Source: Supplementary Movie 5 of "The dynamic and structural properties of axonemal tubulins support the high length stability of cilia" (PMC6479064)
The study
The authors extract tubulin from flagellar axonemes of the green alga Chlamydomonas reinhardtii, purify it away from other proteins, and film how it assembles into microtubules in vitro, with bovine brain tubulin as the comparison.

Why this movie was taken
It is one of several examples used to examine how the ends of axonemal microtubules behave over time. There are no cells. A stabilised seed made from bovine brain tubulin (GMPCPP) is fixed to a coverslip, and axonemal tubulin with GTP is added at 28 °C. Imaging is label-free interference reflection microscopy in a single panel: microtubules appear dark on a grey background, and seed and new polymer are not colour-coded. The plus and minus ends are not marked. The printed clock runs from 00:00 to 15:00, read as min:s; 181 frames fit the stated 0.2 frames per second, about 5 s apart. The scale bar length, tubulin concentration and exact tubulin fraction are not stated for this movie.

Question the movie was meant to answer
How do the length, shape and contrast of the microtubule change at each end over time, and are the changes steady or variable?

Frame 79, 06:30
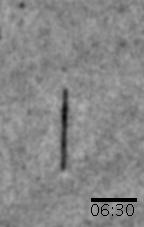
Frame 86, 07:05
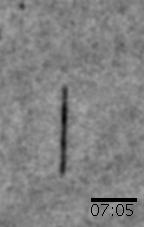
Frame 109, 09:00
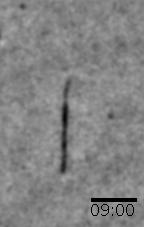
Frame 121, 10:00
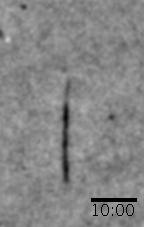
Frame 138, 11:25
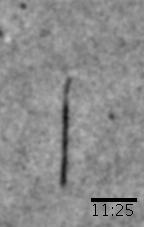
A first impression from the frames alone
Minutes-long pale extension that bends persistently to one side. Seen: a segment reaching about half a scale bar stays paler than the shaft, leans to the same side from about 08:00 to 12:00, and coexists with a nearly stationary shaft edge. Established: complete microtubules are stiff at this length, while tapered or sheet-like ends occur in other tubulins. Inference: axonemal tubulin may sustain an unusually long, laterally cohesive open sheet without catastrophe, which might reflect strong bonds between protofilaments. Height and surface pinning remain alternatives.

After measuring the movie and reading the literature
Long pale leaning microtubule tip, already reported
For about four minutes one end of a single algal microtubule carries a paler, slightly leaning extension that is then quickly filled in; the authors filmed and plotted this same event and read it as an incomplete wall of protofilaments, a cause that the movie itself cannot prove.

Nothing in this movie can count protofilaments, measure height or measure stiffness, so the cause of the pale tip is inferred. What is seen is one event, on one end of one microtubule.

A microtubule end normally stays as dark as the tube behind it. Here a paler extension, about 1.8 um if the bar is 3 um, coexists for frames 84-146 with a shaft edge that moves by no more than about a pixel. From about frame 98 its tip leans some 0.27 um to one side and stays there. Shaft contrast is constant, so focus and display are excluded. The first reader's description is confirmed.

Checking my own result changed one point. After subtracting the empty surface, the extension has about 0.55-0.75 of the contrast it has after repair, and it is palest near its base, not at its tip. That speaks against a simple taper. Other features favour missing protofilaments: contrast near the base falls sharply at frames 81-82 and returns with the shaft unmoved, and the gap later darkens from the shaft outward before the end jumps about 0.7 um in one frame. Pale ends occur in 3 of 4 axonemal movies opened and at 0 of 8 bovine ends. I put fewer protofilaments at about 65% as the main cause.

Lift off the glass is the serious rival, about 25%. A bright, inverted-contrast patch appears past the tip in frames 129-146, well above all 60 control patches. It begins only after the lean has lasted some 2.5 minutes, so it cannot explain the first dimming, but it does suggest that the distal end rose. The link between lean and contrast is mixed: negative in the middle, positive at the outermost band.

The reader's inference of strong lateral bonds is untested. 'Without catastrophe' needs narrowing, because parts of the wall were lost, and the length is ordinary for this tubulin (0.61-3.32 um).

This is the source paper's own result. Fig. 4f matches this movie event by event, and the text reads dim tips as unclosed, stable sheets. A reviewer raised out-of-plane bending and the authors answered with TIRF. In plane, this tip is straighter than those they traced. The nearest other work that I opened shows similar curved ends with kinesin-5. What remains is small: the pale base and the late bright patch, which the text does not mention.

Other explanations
1. Height: a complete or nearly complete microtubule raised or arched off the glass. About 0.25 as main cause; about 0.7 that it contributes at the distal tip late on. For: IRM contrast falls and inverts with height (established; by a simple cosine relation, my estimate, 30-35 nm would halve it); bright patch; the base dip could be an arch; middle-band contrast falls as lean grows (r -0.62 to -0.69, frames 88-145). Against: the outermost band correlates the other way (+0.37); inside frames 120-145 the relation is mixed (-0.12 to -0.63), so slow trends may drive it; dimming starts while straight, 2.5 min or more before any bright patch; TIRF agrees but is also height-dependent.
2. Closed tube with fewer protofilaments: about 0.1; IRM cannot separate it from a sheet (counted inside the 0.65 for fewer protofilaments).
3. Surface sticking fixes the side of the lean: about 0.2 as a contributor; not tested; would not explain paleness.
4. Focus, drift or display artefact: below 0.03. Fixed background did exaggerate the paleness, but does not remove it.

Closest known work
PMC6479064 (source, opened): same movie, event and interpretation. What is left over: the base dip and the late bright patch, which it does not mention. PMC4600729 (opened, passages): long curved plus ends that straighten into the lattice with a kinesin-5 dimer, 34 of 47 microtubules; same kind of structure, but needs a motor, and seen by fluorescence. PMC3243706 and PMC7387542: abstracts only (sheet closure model; flared tips by cryo-tomography). PMC2120473: could not be opened, lead only.

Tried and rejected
My first reading, a step followed by a flat plateau at half contrast, was withdrawn after background subtraction. Fixed-threshold tracking of the filling front failed; per-frame profiles used instead. Segmentation of Movies 1 and 11 picked up noise objects, so only the main filament was read; bovine segmentation was clean. Stiffness from wobble (SD 0.33-0.46 px, noise included) not usable at 5 s frames. Duplicates, splices: none. Which end is plus is not marked; the pale end grew more overall (about 52 against 36 px), which fits plus but does not prove it.

